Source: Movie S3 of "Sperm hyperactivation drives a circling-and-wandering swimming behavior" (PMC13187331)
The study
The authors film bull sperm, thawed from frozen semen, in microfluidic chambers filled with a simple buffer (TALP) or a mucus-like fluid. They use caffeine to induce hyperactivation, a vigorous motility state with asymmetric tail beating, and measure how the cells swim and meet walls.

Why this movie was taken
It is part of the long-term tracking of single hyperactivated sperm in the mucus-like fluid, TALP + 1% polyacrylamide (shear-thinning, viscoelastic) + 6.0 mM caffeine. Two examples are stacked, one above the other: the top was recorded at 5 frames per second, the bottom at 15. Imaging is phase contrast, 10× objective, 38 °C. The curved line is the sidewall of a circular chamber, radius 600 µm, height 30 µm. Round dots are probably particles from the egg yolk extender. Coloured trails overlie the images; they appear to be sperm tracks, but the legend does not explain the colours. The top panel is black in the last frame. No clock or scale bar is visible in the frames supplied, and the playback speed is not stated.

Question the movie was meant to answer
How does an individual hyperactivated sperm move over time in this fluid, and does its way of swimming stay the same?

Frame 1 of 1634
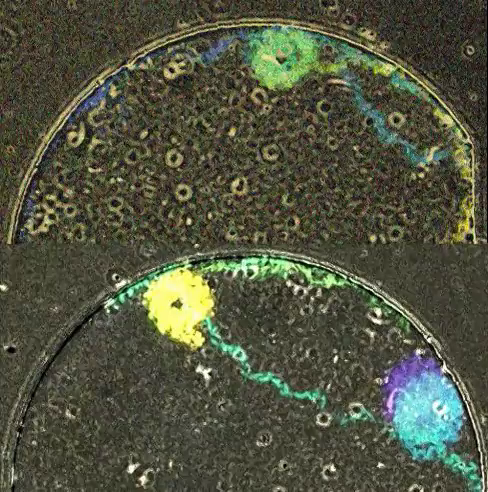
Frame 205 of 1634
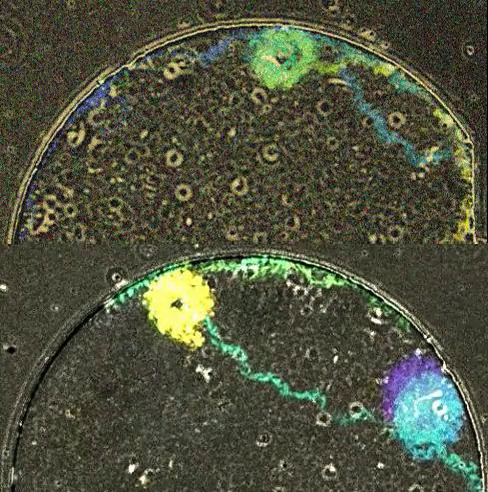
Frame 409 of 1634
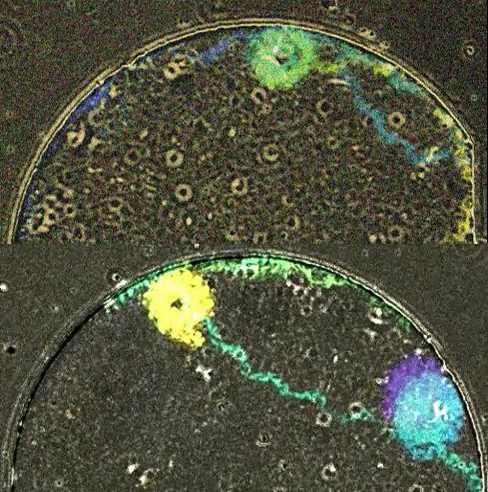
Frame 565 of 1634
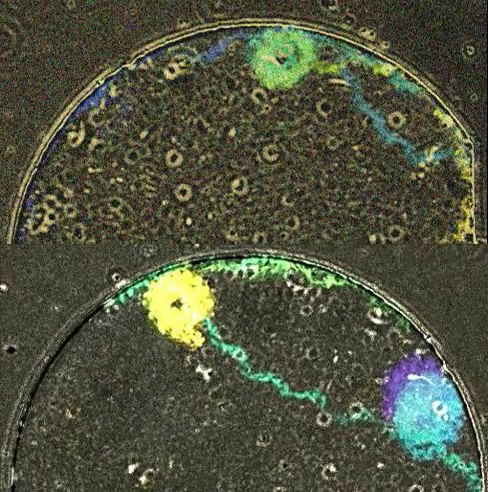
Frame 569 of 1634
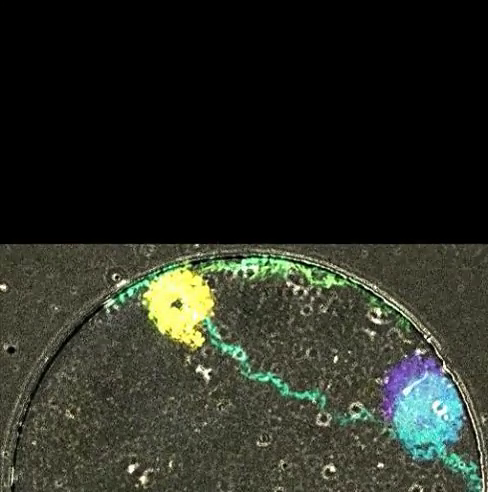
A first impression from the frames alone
The two sperm trace loops of similar size although one may swim and turn about three times more slowly. Seen: both cells take about thirty-two movie frames per loop, advance about 10 µm per movie frame, and leave patches of similar width (very roughly 170-180 µm). The slower-recorded clip ends at about frame 567 and the other at 1634. At the stated 5 and 15 frames per second these are about 113 s and 109 s, nearly equal durations, which supports one movie frame per recorded frame in each panel. Inference: the loop times are then about 6.4 s and 2.1 s, and net path speeds about 50 and 150 µm/s, with nearly the same path curvature. Curvature set by beat shape alone would behave this way in a Newtonian fluid, where geometry does not depend on beat rate. It is less expected in a shear-thinning, viscoelastic fluid, where a threefold change in rate should alter the load on the flagellum. The match could also be a coincidence between two cells.

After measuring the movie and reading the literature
Equal sperm loops, but the clocks are doubtful
Two of two sperm in this movie circle with nearly the same radius and number of movie frames per loop, but the claim that one is three times slower rests on stated frame rates that could not be verified and fit the paper's plots poorly.

The deciding test, raw frame timing, could not be run. The conclusions below are limited by that.

Hyperactivated bull sperm in a polyacrylamide fluid stop rolling and swim in tight circles. The first reader noticed that the two sperm in Movie S3 draw circles of the same size at the same pace per movie frame and reasoned that, since the panels were recorded at 5 and 15 frames per second, one cell must be three times slower on the same path.

The pixel observation holds in 2 of 2 cells. Head-path radii are 49 µm (top) and 44-50 µm (bottom), loops take 32 and 31-33 movie frames, and each advances about 9 µm per frame. Velocity correlation agrees. The top cell supplies only about three and a half clean loops; an earlier stretch was irregular.

Everything biological depends on the clock. Simple tripling of the top frames is unlikely, because the trail overlay fills positions missing from the decoded frames. Debris motion gave no independent clock.

The paper's figures make the stated rates doubtful, without disproving them. At 5 fps the top cell turns at 0.98 per second, below the first-bout rates of 18 of 18 cells in Fig. S4, which I read as 1.7-2.5. At 15 fps the bottom cell turns at 2.95, above those first bouts but within later bouts of two cells. Both values are within 1.5 SD of the population mean. A shared clock near 10 fps would make both ordinary, but nothing documents it and I could not match the bottom cell to a panel. About six tracks in Fig. 2d sampled near 0.2 s are shifted several-fold in time at similar plateau height. No slow cells in Fig. S4 correspond to them, which suggests a timing inconsistency, yet they could be real slow cells with similar loops. Fig. 2a and 2b also carry different durations. I put a timing or labelling problem at about 50%.

Radius independent of rate is not supported across cells: in 18 cells speed and turn rate are uncorrelated (rho 0.11), so U/Omega grows with speed. These are eye readings, and U is shared by both axes of the latter relation.

One lead survives. In 3 of 18 cells speed and turn rate rise together between bouts with radius changing by 6-29%, against the text's constant Omega. The Source Data could test it.

The nearest opened paper is the source itself. Abstracts already connect asymmetric beating without rolling to circular paths. Cause and mechanism are untested here.

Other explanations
A. Truly slow and fast cells whose similar radii are a coincidence (about 30%). For: the legend; nearly equal durations (113 and 109 s); the shifted tracks in Fig. 2d. Against: the top rate is below 18 of 18 first bouts in Fig. S4.
B. Loop radius set by beat shape and independent of rate (about 12%). For: in 3 of 18 Fig. S4 cells (panels 13, 17, 18) U and |Omega| rise together between bouts, with U/Omega going 27.5 to 25, 28 to 36 and 32.5 to 31 µm (eye-read; the middle one changes by 29%); the similar plateau of about six shifted tracks in Fig. 2d. Against: across 18 cells Omega barely varies (CV 0.11), U-Omega rho is 0.11 (p = 0.66), and U/Omega rises with U (rho 0.87; log slope 0.98, 0.76-1.20 with assumed reading error). U is shared by both axes of the last test, so the U-Omega result is the cleaner one.
C. Top panel holds each recorded frame three times, so both cells swim equally fast (about 5%). Test: overlay is as strong midway between decoded positions as at them (wall 10 vs 8, n = 11; diagonal 40 vs 34, n = 8), while images rebuilt from decoded frames fall to about 0.6 midway. This argues against tripling but assumes the overlay is a projection of recorded images rather than a drawn line.
The remainder is unassigned.

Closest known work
PMC13187331 (source, opened): nearest. Same cells, medium and circling; plots U and Omega and says asymmetry sets curvature; no claim found that radius is independent of speed. What would be left as new is only the untested radius-versus-rate relation.
PMC8387022 (opened by keyword only, which returned just references; abstract): bull sperm rolling, asymmetric beat and rheology.
PMC4354980 (abstract only): non-rolling mouse sperm with asymmetric waveform follow circular paths.
PMC8249298 (abstract only): asymmetric planar beat gives a circular path.
PMC5680276 (abstract only): tethered human sperm, rotation and beat harmonics.

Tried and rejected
1. Duplicate-frame search: none among decoded frames, but only every third frame was decoded, so it cannot exclude holding.
2. Particle motion as an independent clock: texture correlation is flat with lag in both panels; no clock.
3. Automatic radius-speed test in Movie S2: about 420 detections per frame, 21 accepted 'circles', mostly 3-11 µm debris. Its output (U-R rho 0.84) goes against constant radius but is not trusted.
4. Matching the bottom cell's sequence (circling to about frame 975, wandering to about 1340, circling) to a Fig. S4 panel: no convincing match by eye at 5, 10 or 15 fps, so the 10 fps idea is not confirmed either.
5. Overlay hue as a clock: follows frame order only loosely.

